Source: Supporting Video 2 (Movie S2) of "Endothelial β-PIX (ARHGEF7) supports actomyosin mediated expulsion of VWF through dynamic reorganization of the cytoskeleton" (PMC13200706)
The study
The authors use siRNA depletion, mutant constructs and imaging in cultured human umbilical vein endothelial cells (HUVEC) to ask what β-PIX, a guanine nucleotide exchange factor for Cdc42 and Rac that also binds the kinase PAK2, does in the actin cytoskeleton and in secretion of von Willebrand factor.

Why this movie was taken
It is the β-PIX siRNA condition of a live-imaging pair; the partner, Movie S1, shows cells given control luciferase siRNA. HUVEC had two rounds of β-PIX siRNA, with a Lifeact-GFP construct added in the second. Green is Lifeact-GFP, a probe for filamentous actin. Cells were stimulated with 100 ng/ml PMA, a protein kinase C activator, before spinning disk confocal imaging. Single panel, 69 frames; the printed clock runs from 00:00 to 04:49, probably min:s, so about 4 s per frame. Whether 00:00 is the moment of PMA addition is not stated. Scale bar 10 µm.

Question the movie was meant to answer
How is actin arranged in β-PIX siRNA-treated cells after PMA, and does it change over time, at the cell edges or elsewhere?

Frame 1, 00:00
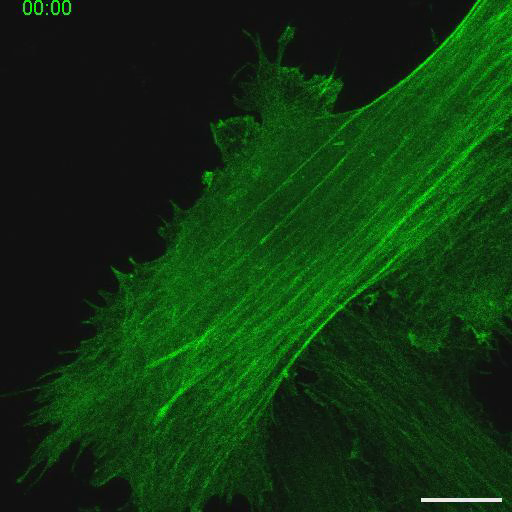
These endothelial cells carry an actin cytoskeleton that divides its work: contractile stress fibres, bundles of actin and myosin II, pull on focal adhesions, while branched and bundled actin at the margin drives lamellipodia and filopodia. In other work, β-PIX sits at adhesions with GIT and PAK and locally activates Rac and Cdc42, promoting protrusion and adhesion turnover. PMA activates protein kinase C, which remodels actin and also triggers Weibel-Palade bodies to release von Willebrand factor, a process in which actin can help expel the cargo. The movie asks how actin behaves after PMA when β-PIX has been targeted by siRNA.

At this first time point the main cell is strongly polarised and probably under tension. Lifeact marks long, parallel stress fibres along its axis, and two thicken and stop within the spread end, probably at adhesions. Smooth, concave margins backed by bright bundles suggest contractile edge cables. Elsewhere the free edge bears tapered spikes, either filopodia or retraction fibres, and a few small, actin-rich ruffle-like flaps, so peripheral actin assembly is not abolished. Dimmer neighbours probably express less Lifeact. One frame cannot show turnover, and without the control neither PMA nor β-PIX loss can be credited with this arrangement.

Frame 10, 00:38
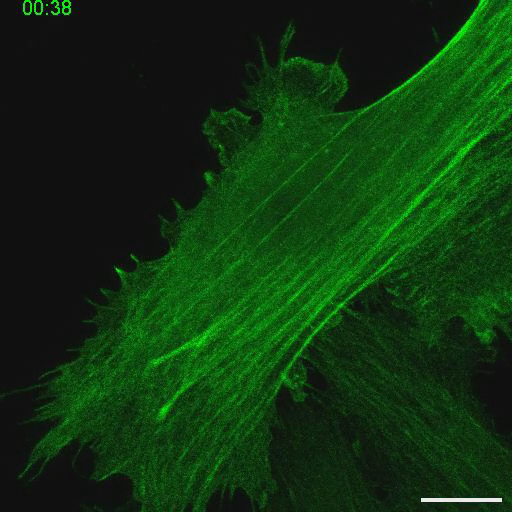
The main cell is remodelling actin fast at a few spots on its margin while its contractile framework stays put. At the side protrusion, two separate ruffle-like flaps fill out over these 38 s into one rounded, actin-rimmed lobe, and the flap beside it advances by roughly 1 µm. Branched-actin polymerisation pushing the membrane probably drives this, so Rac-type protrusion persists here, through remaining β-PIX or other exchange factors. A small ruffle also grows beside the concave edge cable, while a neighbour's flap withdraws.

The stress fibres, edge cables and most marginal spikes keep their positions, which suggests adhesions that are stable on this timescale. Small actin patches inside the cell fade within about 15 s and others appear nearby. They could be actin recruited to fused Weibel-Palade bodies, but endocytic or dorsal actin fits equally well, and no granule marker is present to decide.

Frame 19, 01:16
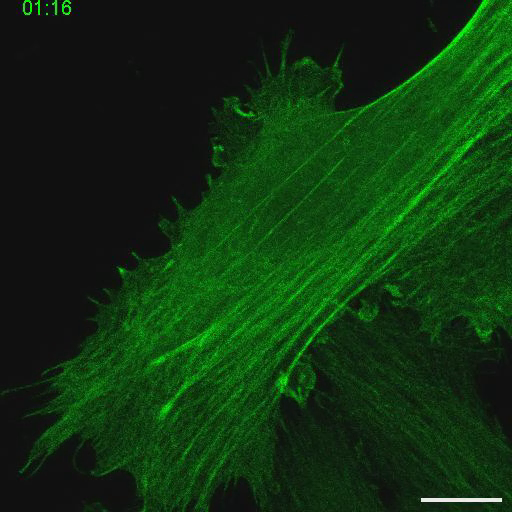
The cell's protrusions are now turning over rather than spreading: the ones that advanced earlier fold back while new ones form elsewhere. On the free side, the rounded lobe stops growing. Its actin rim breaks up and draws in slightly, leaving spikes standing proud, and the flap beside it retreats about 1 µm as its margin curls into a dense actin fold. A lamellipodium that fails to anchor to the substrate typically ruffles back like this, so these protrusions probably lack lasting adhesion, though adhesions are not labelled.

On the opposite side, the ruffle at the end of the concave cable widens by roughly 1 µm, and actin gathers into a bright focus at the cable's tip, perhaps its anchorage. A second rounded ruffle forms farther along the cell border, but which cell makes it is unclear.

The cables and both thick stress-fibre ends hold position, so ruffling remains local and the contractile framework is still not visibly dismantled.

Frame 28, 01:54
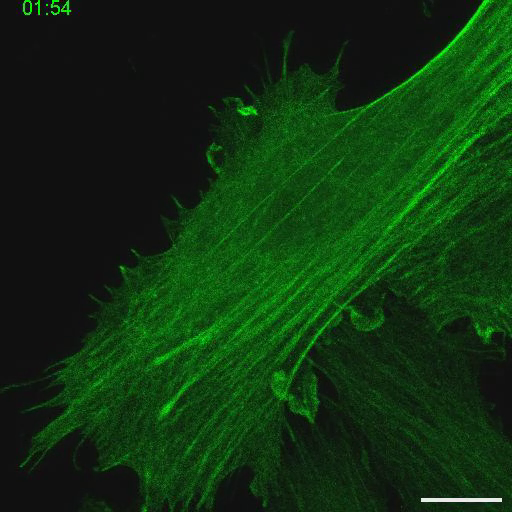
Actin assembly is now strongest along the main cell's concave border, where ruffles follow one another at separate sites. The ruffle at the cable's end lengthens by about 2 µm, and the cup-shaped one farther along widens from about 2.5 to 4 µm. Between them a small rounded ruffle appears within about 10 s and has faded by about 01:50. Such short, local bursts fit transient Rac and Arp2/3 activity, though neither is reported here. The bright focus I called a possible cable anchorage now looks more like a ruffle, because it spreads into a rounded lobe about 2-3 µm across.

On the free side, the earlier lobe loses its actin rim and its membrane draws in between spikes that stay put, which suggests they are tethered. The adjacent fold condenses, while a flap below it loops outward. The neighbour's edge also smooths into a concave arc, consistent with retraction under tension.

The spread end is also slowly giving ground: its tip has drawn in steadily since 00:00, the notch in the margin below the cable is about 3 µm deeper, and thinner bundles there have slid roughly 2 µm toward the cell body. The two thick stress-fibre ends have crept only about 0.5 µm, so they probably sit on firmer adhesions. Small clear gaps also open where a dim, thin sheet met the cable's ruffle.

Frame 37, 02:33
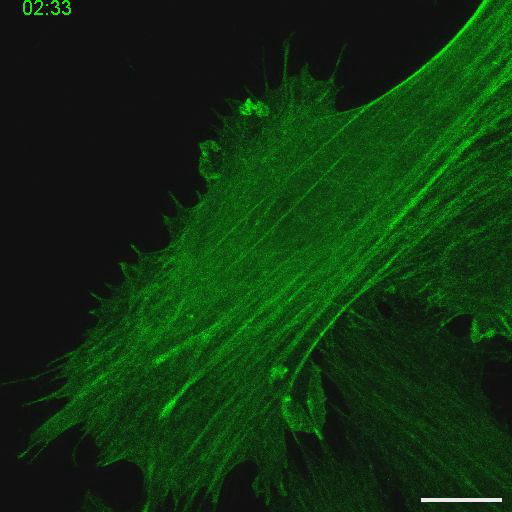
The main cell keeps shifting its ruffling from site to site: as one burst ends, another extends, so actin assembly is moving along the margin without a lasting gain in area. On the concave border, the cup-shaped ruffle dims from about 02:16 and is gone by 02:33, leaving only thin spikes. The ruffle at the cable's end instead advances nearly 2 µm and opens into a leaf with two actin-rich rims. Beside it, the rounded lobe shrinks to a compact focus and separates from the ruffle, which fits a fold collapsing back over the cell; macropinocytic closure is possible but unproven.

On the free side, the lower flap bulges about 1 µm outward, mostly after 02:16, while the dense fold crumples into bright clumps. A neighbour's edge also ruffles more strongly.

Around the leaf, the dim sheet next to the main cell pulls back and leaves fine fibres across clear gaps that have about doubled since 01:54, so contact is being lost here, probably under tension. The spread end's notches and tip keep drawing in, and thin bundles slide inward at about 1 µm per minute, while the thick ends have crept about 0.8 µm in all.

A small actin punctum appears inside the cell at about 02:20 and persists at least 13 s; granule-associated or endocytic actin remain equally plausible.

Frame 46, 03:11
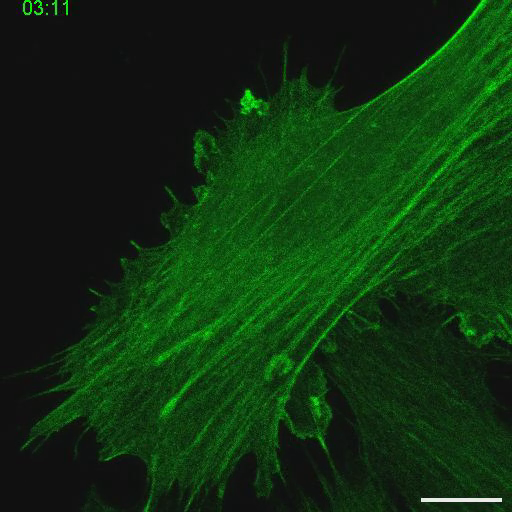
The neighbouring dim sheet now lets go of the main cell, so the small gaps beside the leaf-shaped ruffle merge into one large space. The cell-free area here rises from about 13 to nearly 50 µm², mostly after 02:58, and fine fibres remain stretched across it. A thin lamella retracting under tension, from the dim neighbour or another poorly expressing cell, would explain this; junctions and adhesions are not labelled.

The main cell keeps its actin assembly in small ruffles along the concave border, and one reopens. The compact focus inside the edge unfolds from about 02:50 into a horseshoe-shaped ruffle about 3 µm across. That revises my reading of simple collapse: actin was reassembling around a cup, probably on the dorsal surface. A macropinocytic cup becomes more plausible, but closure and uptake are not visible. In the leaf, actin gathers into a clump while a thin rim remains, consistent with local folding. Farther along the cable, a thin flap spreads between spikes from about 02:45, and a small rounded ruffle follows near 03:07.

On the free side, one flap shifts outward by about 1 µm and a new ruffle forms beside it. Marginal spikes nearer the tip have moved 1-1.5 µm while the spread end's thin bundles slide inward, so the distal cell is shifting as a whole; the thick ends have crept about 1 µm since the start.

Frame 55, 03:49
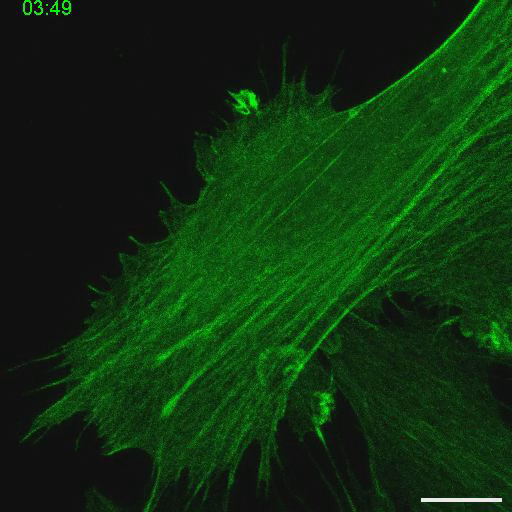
The main cell's cup-shaped ruffle now behaves like a circular dorsal ruffle: its actin arc widens steadily from about 3 to 5-6 µm, and its rim thins as it spreads beside the concave border. An outward-travelling wave of branched-actin assembly, with disassembly behind it, would explain this. In other cells such rings commonly expand from a spot before they contract and form macropinosomes (PMC5481797), so widening alone neither supports nor excludes uptake.

Nearby, the leaf-shaped ruffle collapses. Its outer membrane withdraws mainly after 03:24 and its actin condenses into a clump beside a persistent tethered spike. The thin flap farther along also vanishes, while the small rounded ruffle beside it grows into an open loop. The space between the main cell and the dim neighbour nearly doubles again, to about 90 µm², as the dim sheet finishes withdrawing. Another neighbour's margin pulls into scallops between spikes as its ruffle thickens.

On the free side, flaps lose their actin rims and draw back into concave arcs between fixed spikes, while the dense fold partly unfurls. The thick stress-fibre ends barely move in this interval. Thinner bundles in the spread end have now slid about 4 µm inward since the start and its margin narrows into points, so rapid branched-type assembly coexists with firm thick bundles and a slowly yielding periphery.

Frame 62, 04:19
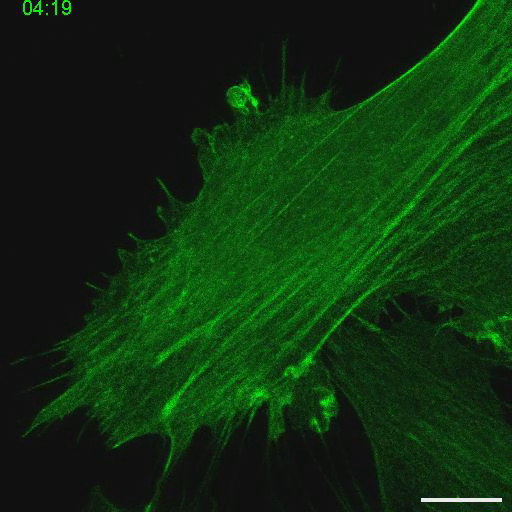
The main cell's spread end now retracts fast, after minutes of slow loss. Between the thicker lower stress-fibre end and the concave cable, the margin draws in by about 2-7 µm depending on the site, mostly after 04:02, and the cell-free area there nearly triples since 03:49, leaving thin retraction fibres behind. Thinner bundles reaching this margin shorten or disappear, while actin gathers into a bright patch just inside it by 04:15. Probably weak adhesions let go under myosin tension, and the slack membrane folds or ruffles; adhesion turnover itself is unseen. The neighbouring sheet had already withdrawn from this border, so lost contact may have contributed, though order alone does not show cause. The two thick stress-fibre ends hold, and the retreating edge now lies close to the lower one, as expected if it marks a stronger adhesion.

The circular ruffle's ring fades by about 04:10, consistent with a spent actin wave. A small loop inside it persists, then condenses at the cable's end; uptake remains unproven. On the free side, the dense fold opens into a rounded loop and a neighbouring flap curls.

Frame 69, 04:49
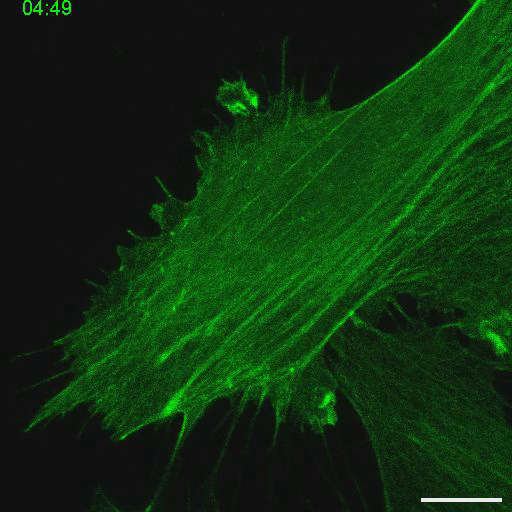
The main cell's spread end keeps retracting until about 04:32 and then nearly stops, as if it is settling onto its remaining attachments. Between the lower stress-fibre end and the concave cable, the margin draws into scallops between thin retraction fibres, and the bright actin patch behind it disperses after about 04:40. The clump at the cable's end shrinks to a punctum, and the leaf-shaped ruffle's remnant condenses, consistent with ruffle actin depolymerising. The lower thick end holds its place to within about 0.1-0.2 µm while it thickens and brightens, and the tether beside it straightens, so this probable strong adhesion resists the tension and may now carry more of it.

On the free side, the rounded loop opens into a crown-like ruffle about 5 µm across, and a small lobe fills out farther along, so protrusive actin assembly continues. Several small internal puncta appear late; a slight focus shift could contribute, and granule recruitment cannot be established.

Over nearly five minutes, these siRNA-treated cells combine long-lived thick bundles and transient marginal ruffling with loss of area at the spread end, slow at first and then fast; only the control can show which features depend on β-PIX.

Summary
Endothelial cells balance myosin-loaded actin bundles, which pull on adhesions, against transient actin assembly that pushes out the margin. Here the main cell kept its thick stress fibres and main edge cables throughout, while small ruffles arose, folded and vanished at shifting sites within tens of seconds. A side lobe filled by 00:38 and drew back between fixed spikes by 01:54. On the concave border, a compact focus present at 02:33 reopened from 02:50, widened to 5-6 µm by 03:49 and faded near 04:10, like a circular dorsal ruffle.

The larger change was loss of covered area. A dim sheet beside the main cell withdrew, first as small gaps and then abruptly after 02:58, leaving nearly 150 µm² clear by 04:49. The main cell's spread end drew in slowly from the start, with thin bundles sliding inward at about 1 µm per minute, and then retracted fast from about 04:02 to 04:32. The two thick stress-fibre ends crept only about 1-1.5 µm over the movie. Probably, tension exceeded what weaker adhesions could hold.

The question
Actin in these siRNA-treated cells is arranged in long parallel stress fibres, concave edge cables, marginal spikes and small ruffles. It does change: the edges change most, through ruffling that shifts from site to site (01:16, 02:33, 03:49), loss of contact with a neighbour (03:11) and retraction (04:19), while the main bundles persist. Inside the cell, apart from the sliding of thin bundles, only faint patches and puncta come and go, and their identity is unclear.

In the control, Movie S1, ruffles are larger and brighter, form long chains along cell borders and persist for the whole movie, and thick parallel stress fibres are less prominent. Control margins retract too, so retraction alone cannot be credited to β-PIX loss. With one field per condition, different Lifeact levels and cell layouts, no knockdown check here and no pre-PMA period, reduced ruffling with thicker bundles is a suggestion that needs quantification over many cells.

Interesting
First, the lower thick stress-fibre end creeps about 1 µm by 03:11 and then stays almost still while the margin around it collapses. This could mean that it sits on a stronger adhesion that slides slowly under load. I am fairly confident of the movement and unsure of the cause. Labelled paxillin, traction force microscopy and a myosin or ROCK inhibitor would test it.

Second, a circular ruffle opens from a compact actin focus beside the edge cable. It could be a PMA-driven actin wave or a failed macropinocytic cup. I am moderately confident that it is a circular dorsal ruffle and cannot judge uptake. Fluorescent dextran, a membrane marker, z-stacks and Arp2/3 inhibition would separate these.

Third, the space between the main cell and its dim neighbour opens before the main cell's fast retraction, growing from small gaps by 01:54 to a wide space by 03:49, with fine fibres left across it. It could reflect loss of cell-cell contact under tension that then unbalances the spread end, but poorly expressing cells may fill the gap. VE-cadherin and membrane labelling, with barrier resistance measured with and without PMA, would test this.

